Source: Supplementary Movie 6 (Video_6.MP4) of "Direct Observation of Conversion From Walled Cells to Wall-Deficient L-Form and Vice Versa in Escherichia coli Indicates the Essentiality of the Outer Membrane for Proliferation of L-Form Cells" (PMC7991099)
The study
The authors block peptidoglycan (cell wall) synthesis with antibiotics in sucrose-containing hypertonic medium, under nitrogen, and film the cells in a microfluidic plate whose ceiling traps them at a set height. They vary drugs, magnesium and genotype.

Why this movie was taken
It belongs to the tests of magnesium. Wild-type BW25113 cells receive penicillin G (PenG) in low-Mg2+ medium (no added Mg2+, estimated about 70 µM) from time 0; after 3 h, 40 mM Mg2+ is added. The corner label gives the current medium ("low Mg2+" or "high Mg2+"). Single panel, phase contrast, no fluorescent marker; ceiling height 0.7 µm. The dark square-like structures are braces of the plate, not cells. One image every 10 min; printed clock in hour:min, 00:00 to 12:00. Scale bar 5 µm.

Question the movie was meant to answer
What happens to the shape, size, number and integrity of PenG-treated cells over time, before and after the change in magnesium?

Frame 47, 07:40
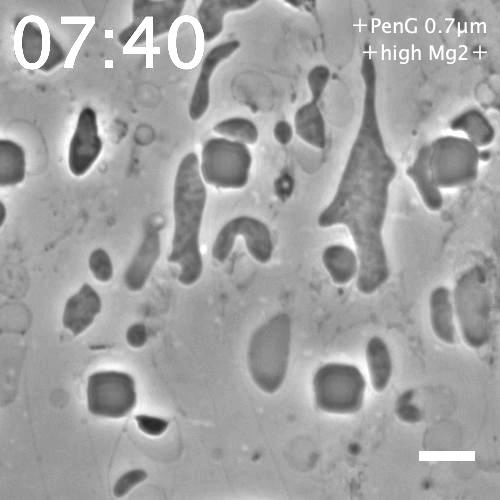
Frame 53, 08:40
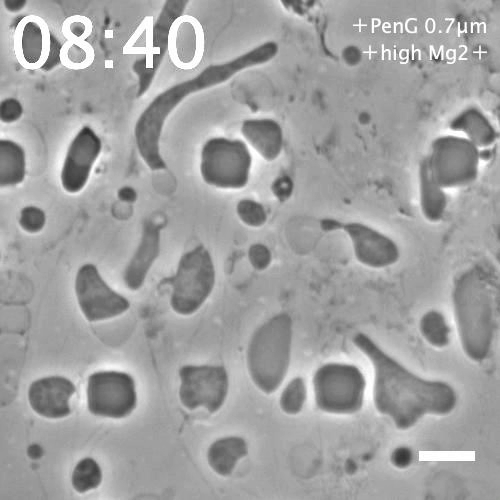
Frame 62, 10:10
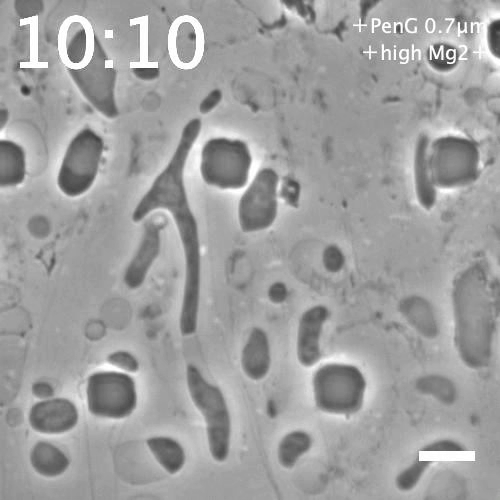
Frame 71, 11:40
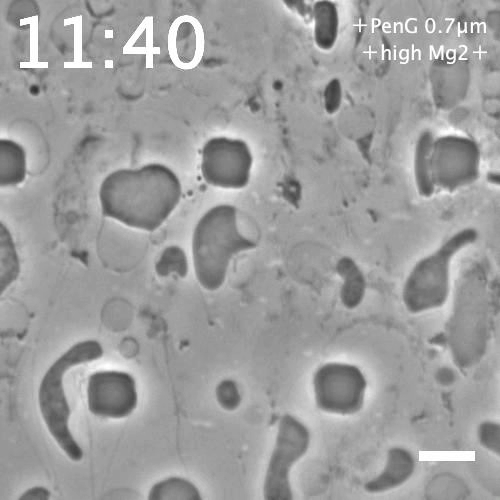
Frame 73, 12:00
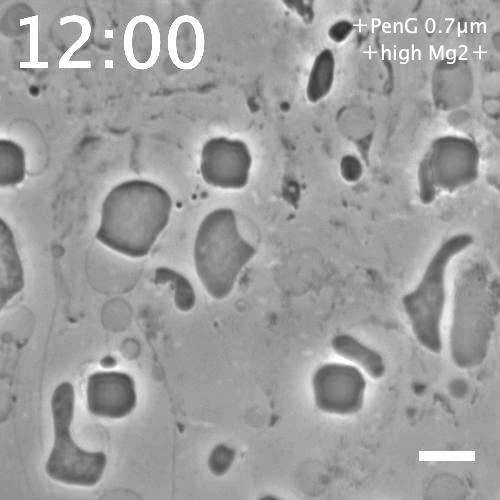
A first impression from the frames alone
A rehydrating condensed cell holds two sharply bounded zones of different density before it lyses. Around 07:50 to 08:10 a paler patch appears inside this dark cell. By 08:30 to 08:50 a well-defined pale block lies between dark ends, and from about 09:50 the pale zone occupies most of the cell while one pole stays dark, until the cell is a ghost at 11:30. Gradual water entry should dilute free cytoplasm evenly within seconds, so a boundary lasting over two hours needs a barrier or a gel. Candidates are an internal membrane compartment, a cytoplasm that solidified on dehydration and dissolves from one side, or cytoplasm shrunken at the pole beside a protein-filled periplasm.

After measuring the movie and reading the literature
Dying wall-less cell keeps two distinct zones
As one shrunken, dark E. coli cell slowly swelled again, its inside split into a pale part and a dark part that stayed sharply distinct for about four hours until it burst, and a second cell in the same film did something similar.

No membrane dye or photobleaching exists for this film, so the cause of what follows is untested.

Penicillin-treated, wall-less E. coli in low magnesium sometimes shrink into very dark, haloed bodies. One stays dark and uniform for about three hours, then slowly swells. A paler region opens inside it at about 07:00, earlier than first reported, and stays distinct from a dark polar cap until the cell bursts between 11:20 and 11:30. The lower boundary is a one-sided step of up to 50 grey levels, at first about 0.3 um wide, later about 0.6 um; the upper side is a gradient.

Of 14 condensed bodies tracked in this field, 4 dilute unevenly and 2 show a clear border: this cell, measured, and one beside a brace, judged by eye, whose dark arm and pale body stay distinct from about 06:30 to 09:10. The other 10 do not show it; some become evenly pale, some lyse and some are lost from view.

In the one cell measured, both zones fade. From 08:40 to 11:20 the cap grows from 4.0 to 5.1 um2 and the rest from 8.4 to 13.2 um2, with summed phase deficits near constant. So the dark zone is not visibly consumed to feed the pale one. This is weak evidence: phase contrast is nonlinear, the cell's own total rose by over 10% earlier, and two other cells were too noisy to repeat the test.

The pale zone is denser than nearby periplasms, which lie close to background. I favour two membrane-bounded compartments, dense protoplast beside diluted cytosol (about 45%). Most of the lower cap disappears on lysis, as contained fluid would. Gelled cytoplasm is the main rival (30%): one ghost kept a dark pole for over six hours and left a dense cone after lysis. Against a gel, two of the bodies had earlier paled and darkened again. Shade-off, a phase-contrast effect, explains symmetric pale centres, not the one-sided step.

A looser version occurs with fosfomycin in Movie 2; no strict case was seen in sampled frames of Movies 1, 2, 5 and 7.

The paper does not mention it; Figure 4D, which shows this experiment, includes the cell unmarked, and Supplementary Figure 3 measures other cells. Its own cytoplasm-periplasm borders are the nearest known result, followed by vacuoles and vesicles in other wall-less bacteria. What is left as new is an intermediate-density zone that stays separate while a condensed cell reswells, in one measured cell and one seen by eye, both of which are then lost.

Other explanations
1. Gelled or aggregated cytoplasm swelling unevenly, about 30%. For: C's dark pole (50-60 against 15-25) persists 03:40-10:00, and after lysis (frame 61) a dense cone survives, displaced about 20 px and shrinking to frame 64; B keeps dark rim clumps; A's upper tip leaves residue. Against: A's lower cap mostly vanishes on lysis; the same bodies B and D had earlier swollen and paled (B frame 28, D frames 21-22) and darkened again, which suits a still fluid, osmotically responsive interior at that time. Dissolution of the cap INTO the pale zone is disfavoured (cap does not shrink). 
2. Two protoplasts under one outer membrane, one leakier, about 10%. For: the paper describes divided cytoplasm in an intact outer membrane after Cef removal, and D's border sits at a neck between two lobes. Against: A's patch starts inside the cell.
3. Optical: shade-off, height or overlap, about 15%. Shade-off explains symmetric dark rims (frames 37-41) and perhaps B and the Fos cells; cell thickness cannot be measured, and D lies beside a brace with a strong halo. It does not predict A's one-sided 45-50 level step, only 0.3 um wide when first seen.

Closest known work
Nearest, opened: PMC7991099 (source): outer-membrane-bounded periplasm beside dense cytoplasm, larger in low Mg2+, and cytoplasm divided within one outer membrane. Same: two zones, sharp edge. Differs: its periplasm is near medium density and the cells are growing.
PMC7264237 (opened): penicillin-treated Lelliottia spheroplasts with vacuoles and large periplasm, Enterococcus with large vacuoles. Differs: enlarging cells, no density history.
PMC5123018 (opened): Listeria L-forms with internal vesicles of medium-like or cytoplasm-like phase density. Differs: Gram-positive, proliferating.
Not opened: PMC3368840, PMC3325977, PMC8386018 (abstracts only).
Left as new: a condensed wall-less E. coli that reswells with an intermediate-density zone sharply separate for hours (1 cell measured, 1 by eye). Searches in checks found no such report; they cover only open PubMed Central titles and abstracts.

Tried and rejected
Dark zone dissolving from one side in A: cap area grows, deficit steady. Overlap in A: frames clear of neighbours show the same structure. Frozen frames: none. Otsu segmentation with a high cut-off failed at frame 60 and from 64; replaced. Apparent cap growth at frames 46-52 not used: the search window clips the cap. Extending the conservation test to B and C failed: totals too noisy. Movie 5's pale core not counted: deficit about 5-19. The detector is limited (darkness and size cut-offs, brace surroundings excluded in part), so 4 of 14 is a description of this field, not a rate.

